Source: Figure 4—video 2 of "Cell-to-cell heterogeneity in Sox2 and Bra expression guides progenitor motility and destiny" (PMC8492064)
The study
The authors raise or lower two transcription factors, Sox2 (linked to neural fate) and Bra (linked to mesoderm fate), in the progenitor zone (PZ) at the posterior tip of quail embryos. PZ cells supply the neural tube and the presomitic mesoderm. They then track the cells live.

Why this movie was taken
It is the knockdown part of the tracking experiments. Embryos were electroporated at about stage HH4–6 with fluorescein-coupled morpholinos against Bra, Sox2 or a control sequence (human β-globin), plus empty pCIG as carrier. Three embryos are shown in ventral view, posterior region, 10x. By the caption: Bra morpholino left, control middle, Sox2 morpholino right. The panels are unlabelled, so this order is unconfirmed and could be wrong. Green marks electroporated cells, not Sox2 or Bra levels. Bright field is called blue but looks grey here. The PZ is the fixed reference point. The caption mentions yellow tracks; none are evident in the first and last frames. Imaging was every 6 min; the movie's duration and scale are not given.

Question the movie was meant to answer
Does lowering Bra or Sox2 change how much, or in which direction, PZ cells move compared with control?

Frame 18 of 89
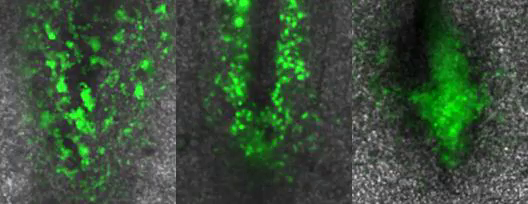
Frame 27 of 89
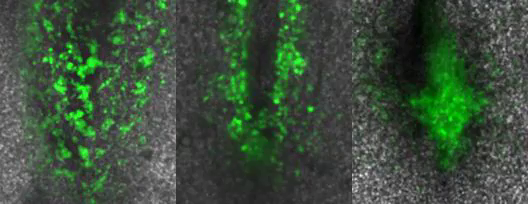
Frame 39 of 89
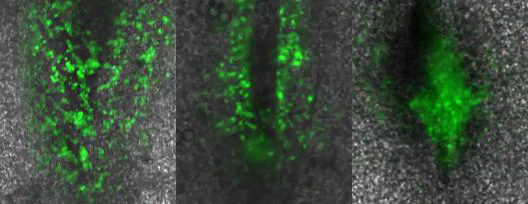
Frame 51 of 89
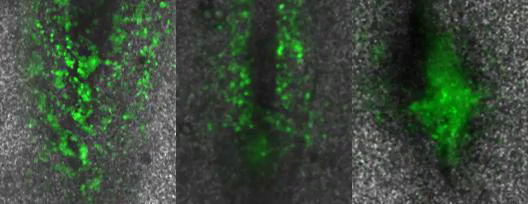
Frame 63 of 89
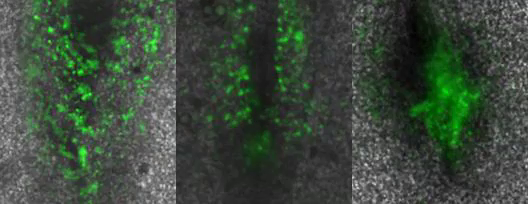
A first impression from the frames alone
Mesoderm-side cells near and far from the PZ move headward by nearly the same amount, as if the tissue translates as a block and stretching is concentrated next to the PZ. Seen: one isolated bright spot outside the column can be matched through most of the intermediate images. By eye it moves headward about as far as the bright column cluster ahead of it, with only a slight medial shift. The head-tail distance between the two stays nearly constant while both move away from the PZ patch. Inference: uniform stretching of the axis would increase the spacing between them, and independent random migration would scatter them. Near-equal displacement suggests a shared tissue flow, with extension or new tissue added mainly at the PZ-mesoderm border. That would also explain the gap opening there, and it separates passive transport from active motility, which the earlier notes could not do. These are rough visual positions from one embryo, and the spot's identity between images is likely but not proven.

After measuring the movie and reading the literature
A lone cell keeps pace with distant cluster
In one quail embryo, one lone labelled cell and one cluster farther forward really do move away from the growth zone in step for about an hour, but wider measurements do not show that the mesoderm in general moves as a block or that stretching is confined to the growth-zone border.

As a bird embryo lengthens, its progenitor zone moves tailward and leaves mesoderm behind. This movie follows the zone, so mesoderm appears to flow headward. The first reader saw a lone cell and a cluster ahead of it flow equally far, and proposed that mesoderm moves as a block, with stretching concentrated beside the zone.

First, what the larger claim lacks. Passive carriage cannot be told from active migration without a matrix marker. No paired medial-lateral test or error-bounded strain across the border was made. Where generality could be tested, in PZ-fixed embryos, strain was higher near the zone in only 2 of 10 mesoderm columns, lower in 2 and undecided in 6.

The sighting itself is sound, for one pair in one embryo over 12 intervals. The file repeats images, giving 30 real time points. The cell moved 23.4 px and the cluster 24.6 px; spacing ran from 48.8 to 50.0 px, always within 45.2-51.1. Uniform stretch predicts 38-53 px for the cluster, depending on whether the zone is treated as still. The cell's identity is likely, not certain.

Around the pair, right lateral mesoderm and the left column show no resolved gradient in this window, whereas the right medial column slows near the zone over about 50 px. Patch results are mixed: left patches moved 17.3, 20.5 and 21.6 px, not slowing toward the zone, and one medial patch kept pace with a lateral one. Separate patch tracks suggest a slight lateral decline. Labelled texture inside the zone also drifted headward at 0.98 px per step, matching adjacent medial cells, so border strain is not visible in this window. Before frame 27, speed rises with distance on the right, the first reader's own refutation condition. Later border strain is hinted at on the right only.

In Figure 3 video 3, the far mesoderm is almost still and tailward speed builds up posteriorly for two thirds of the movie, then a far gradient appears. Overexpression embryos are split, and their control runs opposite on one side.

The source paper reports shared posterior movement, a faster progenitor zone and subtraction of average tissue motion, without a distance profile in the figures opened. Chicken work describes posterior expansion. Benazeraf 2010 and 2017 were unreadable, so novelty cannot be claimed.

Conclusion: a true but narrow observation, best explained as ordinary elongation in a moving frame; the cause is inferred, and block-plus-border mechanics are not established.

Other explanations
Uniform stretch of the axis: rejected for this pair and window (38-53 px predicted, 24.6 measured; a check and arithmetic), under 5%; a near-uniform gradient remains compatible with right lateral cells in frames 1-27.
Chance agreement between a motile cell and a cluster: one pair only; separation wanders by about 6 px, and the region-level speeds agree only within 0.3-0.5 px per step. About 15%.
Shared registration shift: adds equal steps to both objects and sets absolute speed, but cannot change their spacing. About 5% as a full explanation.
Spot identity swap: no rival peaks, but dimming and one reversal. About 10%.
Middle panel not the control: the left and right panels resemble Sox2-Mo and Bra-Mo in Fig 2I and 2H, opposite to the caption (by eye); the middle would be control either way, but its order is unconfirmed. About 15-20%.
Passive versus active transport: undecided, no test available.

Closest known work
PMC8492064 (source, opened): nearest paper opened. Same: shared posterior tissue movement, faster PZ, random motility on top. Differs: no profile with distance, no lone-cell/cluster comparison.
PMC11466625 (chicken, passages read): posterior PSM expansion drives elongation and progenitor influx through coupling with axial tissue. Same place of expansion; differs in method, and it reports no such cell pair in the passages read.
PMC7843932 (review, passages read): posterior growth is not driven solely by the NMP region; context.
PMC12633790 (abstract opening only): PSM solidification, a possible reason for block-like anterior motion.
Benazeraf 2010 and 2017: could not be read (PMC3118990, PMC5769638 and PMC13471720 were unavailable; the second id was a guess). The source paper cites them for non-directional corrected PSM motion and faster PZ movement; they may already hold the velocity map.
Left as new: only the measured 23.4 versus 24.6 px for one pair, and an untested side-dependent gradient.

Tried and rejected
Uniform stretch for the pair: rejected. Repeated frames: found, and only unique images used. Method blind to stretch: rejected on synthetic images.
Against the wider pattern: OE-left left side and control right side of Fig 4 video 1 reversed (P 0.00, 0.01); left panel of this movie has strain spread over far and near on its left side (0.0129, 0.0104) and speeds of 0.1-0.6 px on its right (P 0.91, undecided); right panel of this movie not measured; late medial right column flat (near 0.0001, -0.0079 to 0.0142); late medial patches faster near the PZ (2.12, n 2) than far (1.25, n 6). Fig 3 video 3, last third: far mesoderm also has a gradient (right PSM -0.92 to -0.15 px from y 130 to 220).
Late left column has a near gradient (0.0172, 0.0016 to 0.0349).
Limits: green excess in the middle panel falls from 24.4 to 7.9; patch bins hold 1-15 tracks, windows overlap in cells, and bootstraps resample time steps, not embryos.

